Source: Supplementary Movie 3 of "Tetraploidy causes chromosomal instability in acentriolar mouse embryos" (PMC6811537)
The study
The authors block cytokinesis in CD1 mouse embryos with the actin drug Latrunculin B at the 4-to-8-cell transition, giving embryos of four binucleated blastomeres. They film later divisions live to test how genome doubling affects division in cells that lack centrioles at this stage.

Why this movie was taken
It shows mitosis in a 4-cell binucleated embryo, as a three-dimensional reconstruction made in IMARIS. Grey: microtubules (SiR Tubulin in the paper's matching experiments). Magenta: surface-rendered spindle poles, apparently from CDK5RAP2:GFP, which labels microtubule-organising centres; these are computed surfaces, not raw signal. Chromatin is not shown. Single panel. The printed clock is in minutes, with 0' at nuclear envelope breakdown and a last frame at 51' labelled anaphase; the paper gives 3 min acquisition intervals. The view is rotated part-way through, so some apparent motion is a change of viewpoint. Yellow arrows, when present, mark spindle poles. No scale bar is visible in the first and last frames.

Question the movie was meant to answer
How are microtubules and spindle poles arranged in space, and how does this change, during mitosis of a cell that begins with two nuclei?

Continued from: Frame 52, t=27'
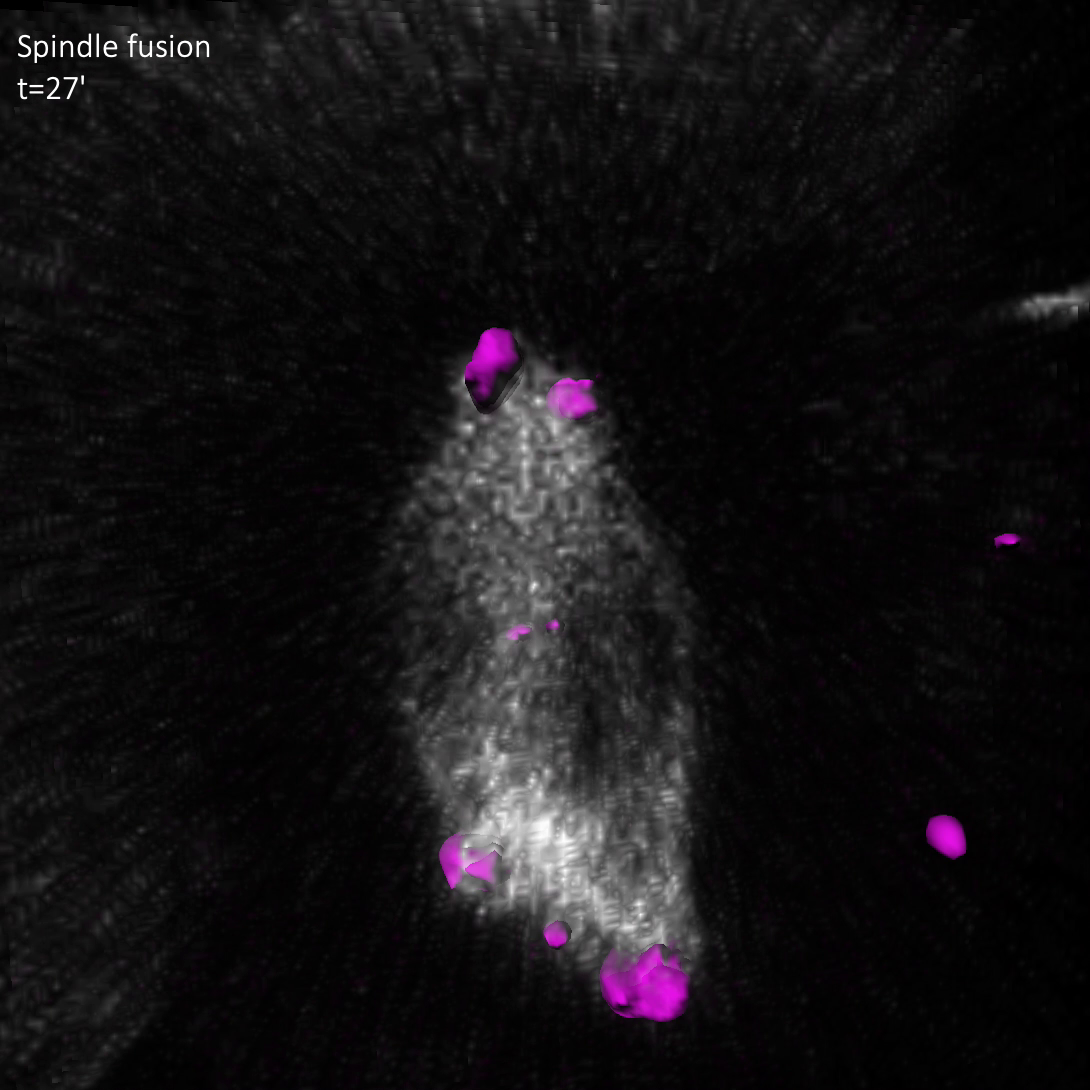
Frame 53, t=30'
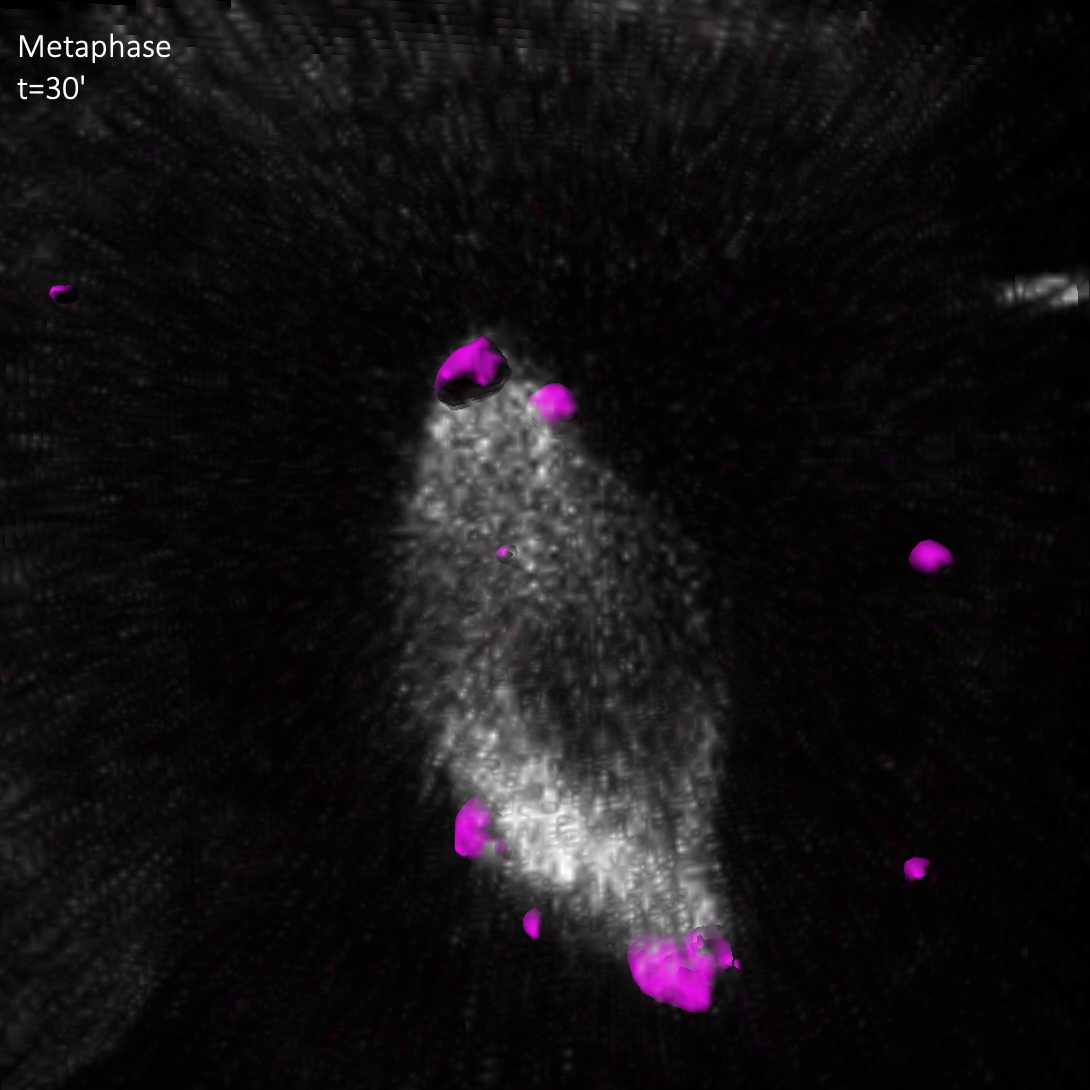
The cell has reached metaphase, by the authors' label, with the two arrays joined into one spindle while its pole material remains in four CDK5RAP2 bodies. Pole gathering at the split end has reversed: those poles move apart by about a seventh, yet the dense microtubule sheet between them stays continuous and the cleft does not reopen. The joined microtubules therefore seem to tolerate a broad, double-poled end, although rolling about the long axis could also widen this gap. The converging-end pair keeps its spacing.

The microtubule body holds its length, supporting a near balance of outward and inward forces. The poles of the longer side keep their distance to within about 2%, but those of the shorter side draw together by about 8%. The shorter side's CDK5RAP2 bodies therefore shift relative to the spindle they sit on; inward pulling or tilt in depth could explain this.

The dim zone near mid-spindle persists and broadens, which would fit chromosomes aligning there, but chromatin is unlabelled. The satellite focus keeps its distance from the shorter side's pole while separating from the largest, so assigning it to the longer arm was probably wrong.

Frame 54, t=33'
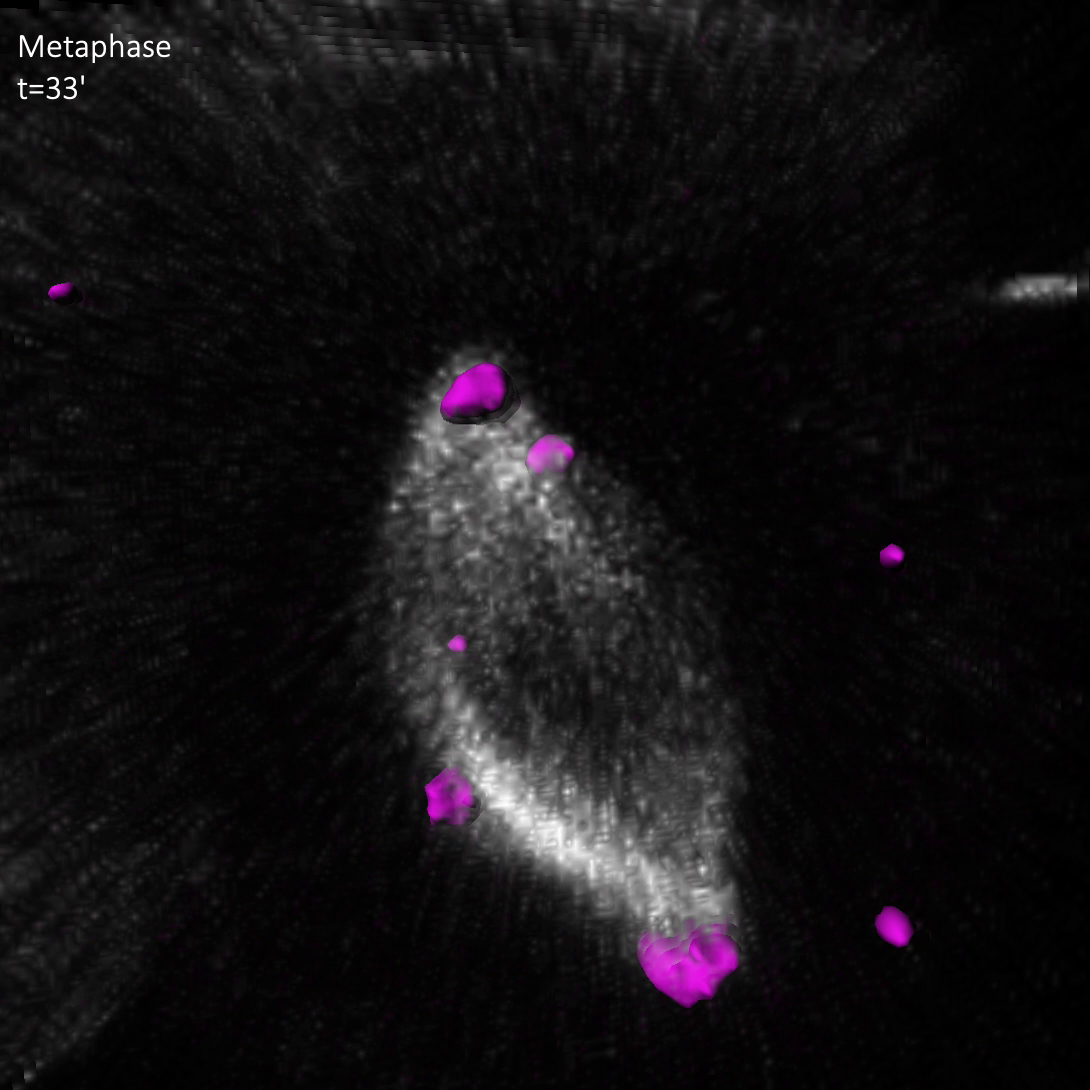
The joined spindle holds its length while its pole material shifts inward along it, rather than focusing into two tight poles. The CDK5RAP2 bodies of each side come about a tenth closer in 3 min, yet the microtubule body keeps its length to within about 2%, so the spindle itself is not collapsing. Instead microtubules, which ended at the outer pole at 30', now extend slightly past it. Pole bodies may be slipping back from minus ends that other proteins hold, though tilting in depth could produce the same offset. The split-end poles separate by another sixth, continuing the reversal, while the converging-end pair widens only slightly. Rolling could contribute, but pole clustering is still not catching up, and four bodies persist.

The dense microtubule sheet narrows into a sharper band running directly between the split-end poles. It may be crosslinked bundles holding this double-poled end together, or a layer seen more edge-on. The dim zone behind it is clearer, compatible with chromosomes or simply sparse microtubules. The satellite focus is no longer visible, but absorption into a pole was not seen and it may have fallen below the surface threshold.

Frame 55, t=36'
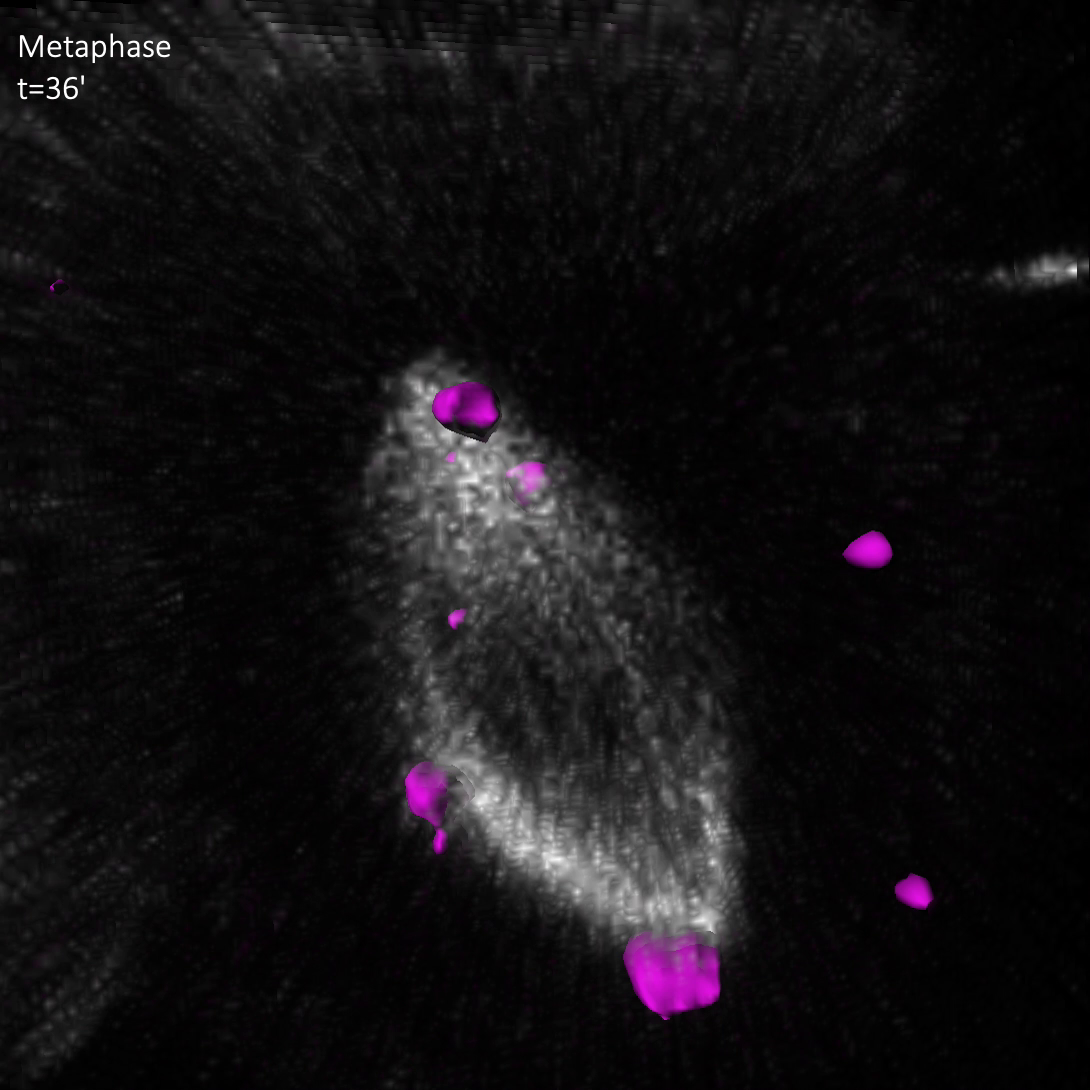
The joined spindle is settling into a broad metaphase form, with the shifting of pole material seen at 33' slowing and pole clustering still stalled. Both sides lose only about 2 to 3% of their pole-to-pole length, while the split-end CDK5RAP2 poles separate by about 4% and the converging-end pair keeps its spacing. The microtubule body keeps its length and widens at its middle by roughly a tenth. Outward sliding and inward forces are probably close to balance.

The band between the split-end poles loosens, and microtubules along the longer side's edge become clearer where they converge on the largest pole. Together they border the persistent dim zone, consistent with bundles around aligned chromosomes. Chromatin is unlabelled here, but in the study's chromatin-labelled binucleated cell tubulin is likewise dimmest where the chromosomes lie. At the other end, microtubules project beside and further beyond the outer pole, so that end is not tightly focused on its pole material, unless depth offsets the two.

A small CDK5RAP2 fragment appears by the shorter side's pole and another near the outer pole; local MTOC shedding or surface thresholding could explain both. Four main poles persist.

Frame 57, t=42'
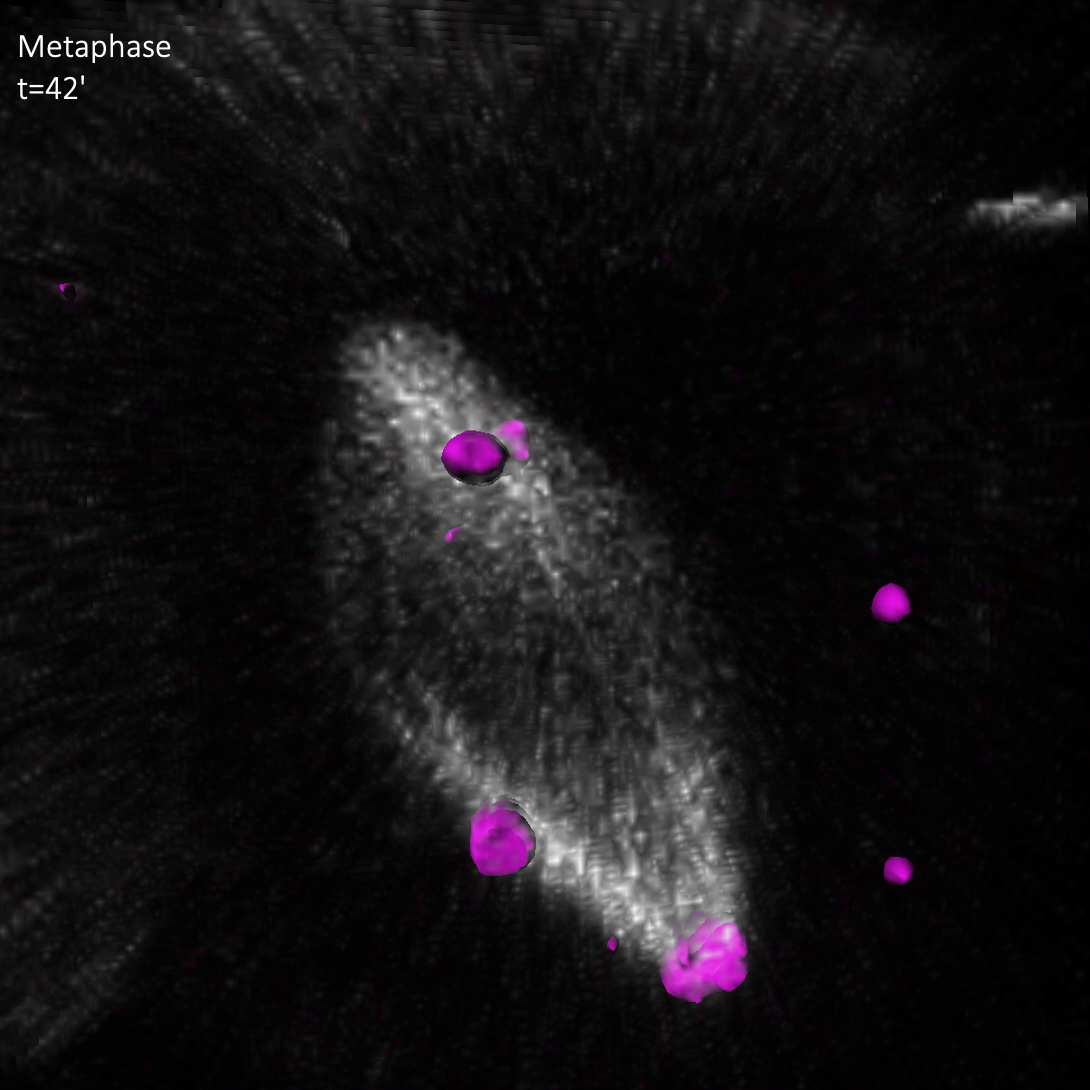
The fused spindle is lengthening late in metaphase, and its two original arrays shift past each other along it. The inner pole moves outward until it is level with the outer one, which itself shifts toward the split end, while their sideways gap changes little. The converging-end gap therefore halves because the poles draw level, not because pole clustering has resumed. The shorter-side pole moves with the outer one, its partner since 6', and the largest moves the opposite way with the inner. Split-end spacing falls by about a fifth as a result. The first pair keeps its separation, whereas the inner-to-largest distance grows by about 8%.

Antiparallel sliding between the arrays could drive this. Tilt of the whole spindle could mimic it, because the first pair now stands clear in front while the inner and largest poles both look veiled, so the arrays have come to lie one behind the other in this view.

The microtubule body grows by about 13% in 6 min and now extends beyond both converging-end poles by about a fifth of its length, so that end seems to be organised without pole material at its tip, unless depth offsets the two. Fibres cross the dim zone more evenly. The fragment by the shorter-side pole disappears, by absorption or thresholding. Four CDK5RAP2 bodies persist unfused.

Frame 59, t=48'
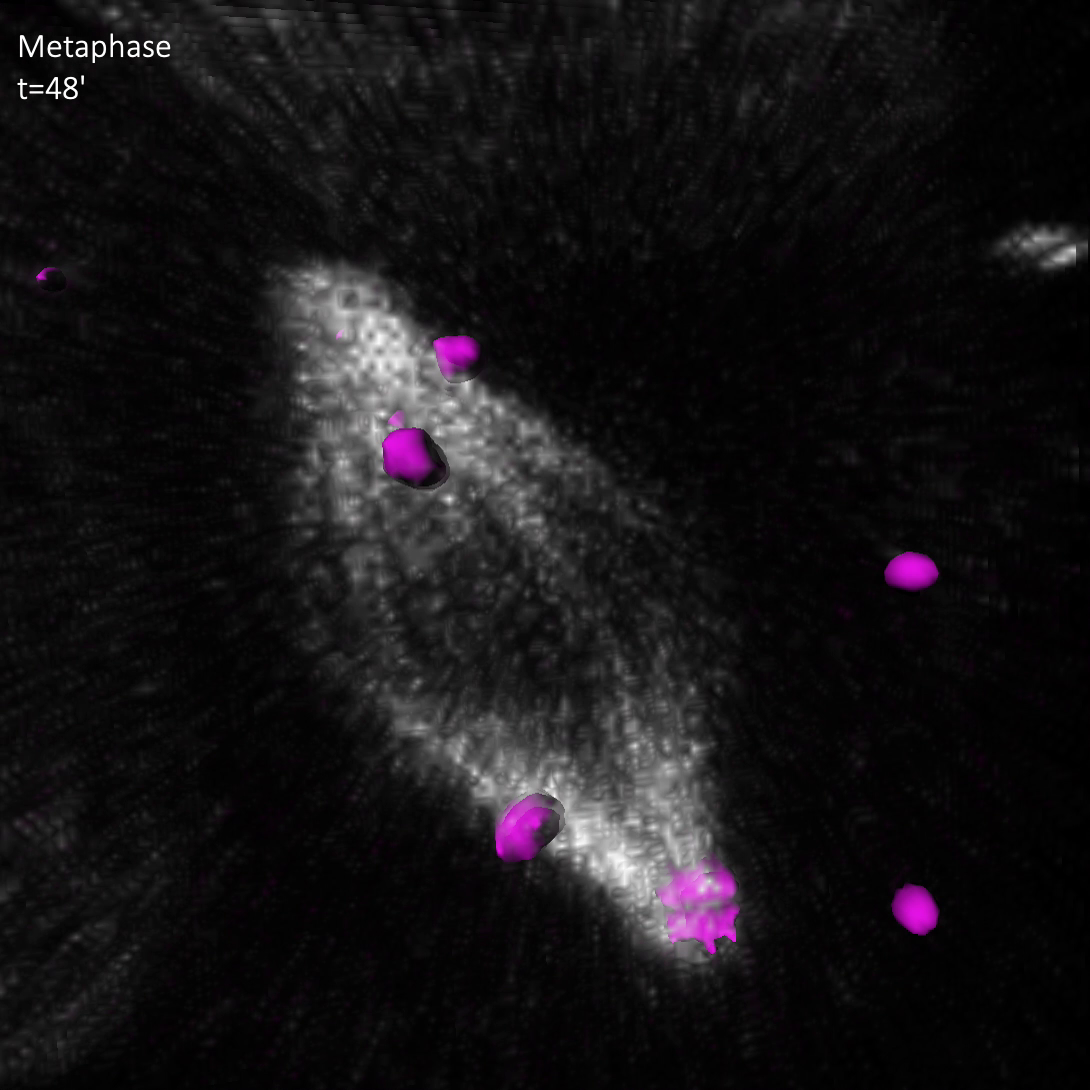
The fused spindle is still in labelled metaphase, and its two arrays keep shifting past each other rather than focusing their poles. The inner pole, level with the outer one at 42', moves on and is now the outermost CDK5RAP2 body at its end, so the converging-end gap more than doubles, mostly after 45'. The narrow gap at 42' was thus one moment in a passing movement. The split-end poles still close by about a fifth, mainly because the largest pole moves in the same sense as the inner one.

The inner-to-largest distance grows by another 8%, while the outer and shorter-side poles keep their spacing, and the angle between the two arrays falls from about 16° to 7°. Sliding between arrays could do this, but the inner pole also emerges from its microtubule veil while the largest becomes more veiled, so tilt or roll probably contributes and could mimic much of it.

The microtubule body lengthens by nearly another tenth. Microtubules at the converging end become denser and extend well past both poles, strengthening the idea that pole material need not cap that end. The mid-spindle dim zone is clearer again, perhaps around aligned chromosomes. Four bodies persist, with no visible sign of anaphase.

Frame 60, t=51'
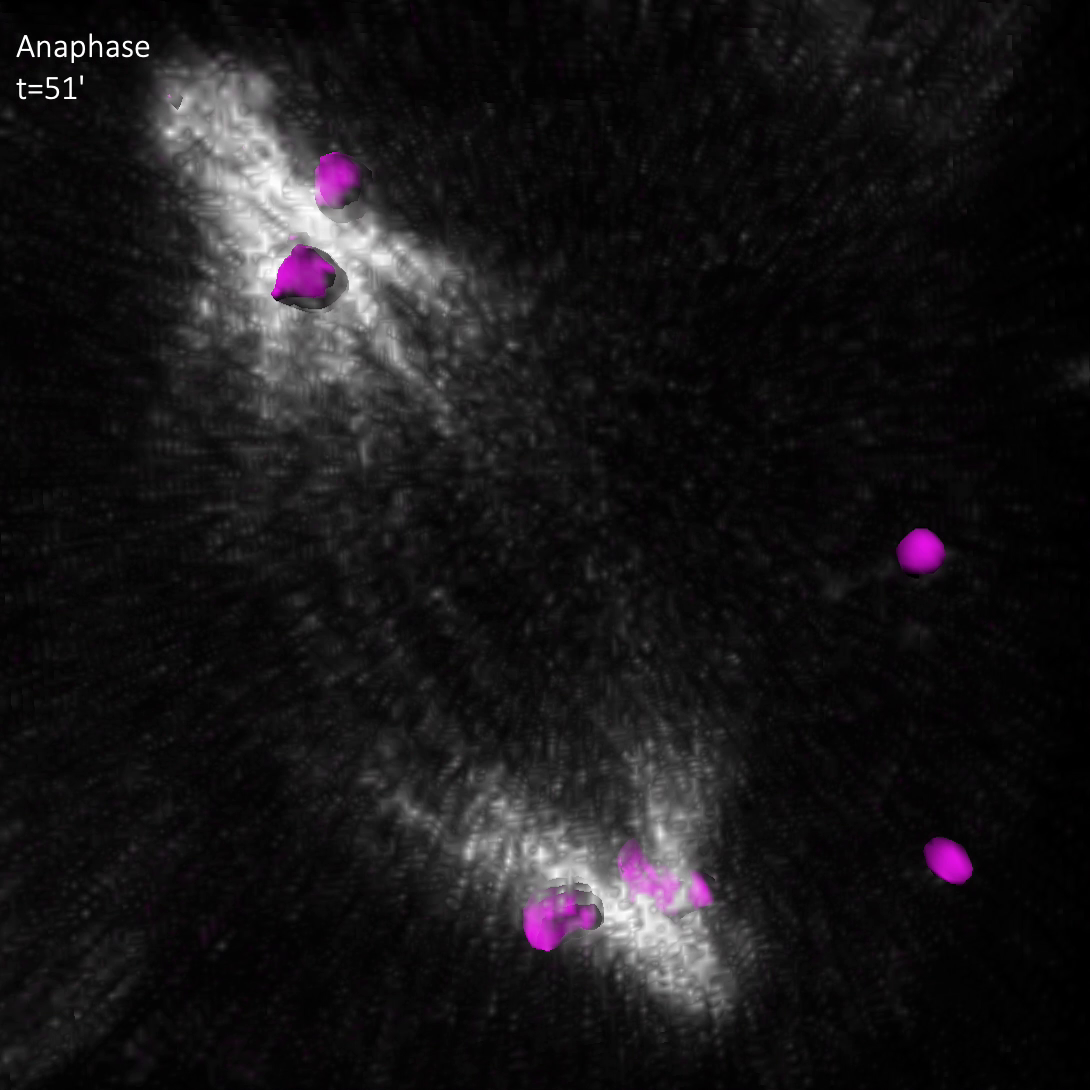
The cell has entered anaphase, and the fused spindle pulls apart as a single two-ended machine although four CDK5RAP2 bodies remain. In 3 min the distance between the two pole pairs grows by almost half and the distance between the microtubule tips by about a third, against 4 to 5% in the preceding steps. With the mid-spindle emptying, this is too much to be tilt alone. The dense microtubules split into two masses, each fanning toward the middle and holding two poles. APC/C-driven loss of cohesion and falling Cdk1 activity have probably released chromosomes while sliding drives the ends apart, but chromatin is not shown, so accurate segregation cannot be judged.

Most movement is at the converging end, whose pole pair keeps roughly the same spacing. The array with the outer pole stretches by about three-quarters and the other by just over a quarter, which leaves them almost parallel and brings the split-end poles level. The split-end gap shrinks by about 40%, partly perhaps by rolling, without fusing. Pole clustering therefore did not have to finish before anaphase; joined microtubules may be what gives two poles per end a common direction, though nothing here tests that.

Microtubules now extend past the poles at both ends. In the study's diploid 8-cell control they also run past the main CDK5RAP2 body at anaphase, so this is not peculiar to the doubled cell. The largest pole looks fragmented, by dispersal or veiling. No dense midzone bundle is visible yet.

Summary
The embryonic cell, which lacks centrioles, begins mitosis with two nuclear territories, sparse microtubules and CDK5RAP2 pole material in three main foci (0'). The lobed focus splits by 3', so each territory is flanked by two poles, and from 6' microtubules thicken rapidly around and between them, as if two bipolar arrays were forming. They are linked by a shared band early on. Between 9' and 18' the arrays lengthen, first opening to an angle of about 54° (15') and then drawing together sideways and swinging toward a common axis, leaving a cleft at one end. At 21' four poles remain on one body whose two arrays are still skewed by about 35° in depth. The cleft is nearly closed by 27', and metaphase is labelled from 30'. Up to 36' the microtubule body keeps its length while pole material shifts inward along it; from 36' to 48' the body lengthens by about a quarter and the two arrays shift past each other, so the order of the two poles at the converging end reverses. By 51' the spindle separates into two microtubule masses, each holding two main poles. Crosslinkers and motors probably drive joining and sliding, but none was tested here.

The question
The movie answers this clearly for overall organisation and partly for mechanism and distances. Two arrays form beside each other, each with two poles, and join laterally into one spindle with two pole bodies at each end, one from each array. The 0'–6' frames show four poles arising and 12'–27' the joining. The rotation at 21' shows that the converging-end poles are nearly twice as far apart as they look, and that no dense bundle ties neighbouring poles directly at that time. The 30' frame shows one metaphase body, and 51' shows two-way separation with two poles per end. In mouse zygotes, too, two arrays form around separate genomes and then align their axes (described in PMC8563290). Tilt and rolling confuse many smaller changes in spacing. Chromatin is unlabelled, so chromosome alignment, mixing of the two genomes and segregation accuracy cannot be judged. One cell cannot show how typical this is: in the study's other binucleated movie the arrays fuse end to end and one main pole body is visible at each end.

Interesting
First, microtubules extend well past the CDK5RAP2 bodies, by about a fifth of the spindle's length at one end from 42' and at both ends by 51'. The diploid 8-cell control shows a milder version, so this may be general to these acentriolar spindles. In cultured cells NuMA binds minus ends without γ-tubulin complexes and recruits dynein activity to focus them (PMC5706958), and could hold the tips here. I am moderately sure, since depth could mislead. Imaging raw CDK5RAP2, γ-tubulin and NuMA, with NUMA depletion, would test it.

Second, microtubules join before poles do, and the poles never visibly fuse. Bipolarity may therefore depend on lateral bundling more than pole clustering, and the number of pole bodies per end on how the two nuclei lie. The order is fairly certain, the cause speculative. Acute inhibition of kinesin-14, dynein or kinesin-5 during 9'–21', or laser cutting of the shared band, could separate them.

Third, the two arrays seem to keep their identity in metaphase: from 36' to 48' each pair of sister poles moves as a unit, in opposite directions along the spindle. They may be sliding on each other, which would mean the two halves are only loosely crosslinked. I have low confidence, because the arrays lie at different depths by then and a tilt would look similar. Isotropic imaging with differently marked chromosome sets would test it.

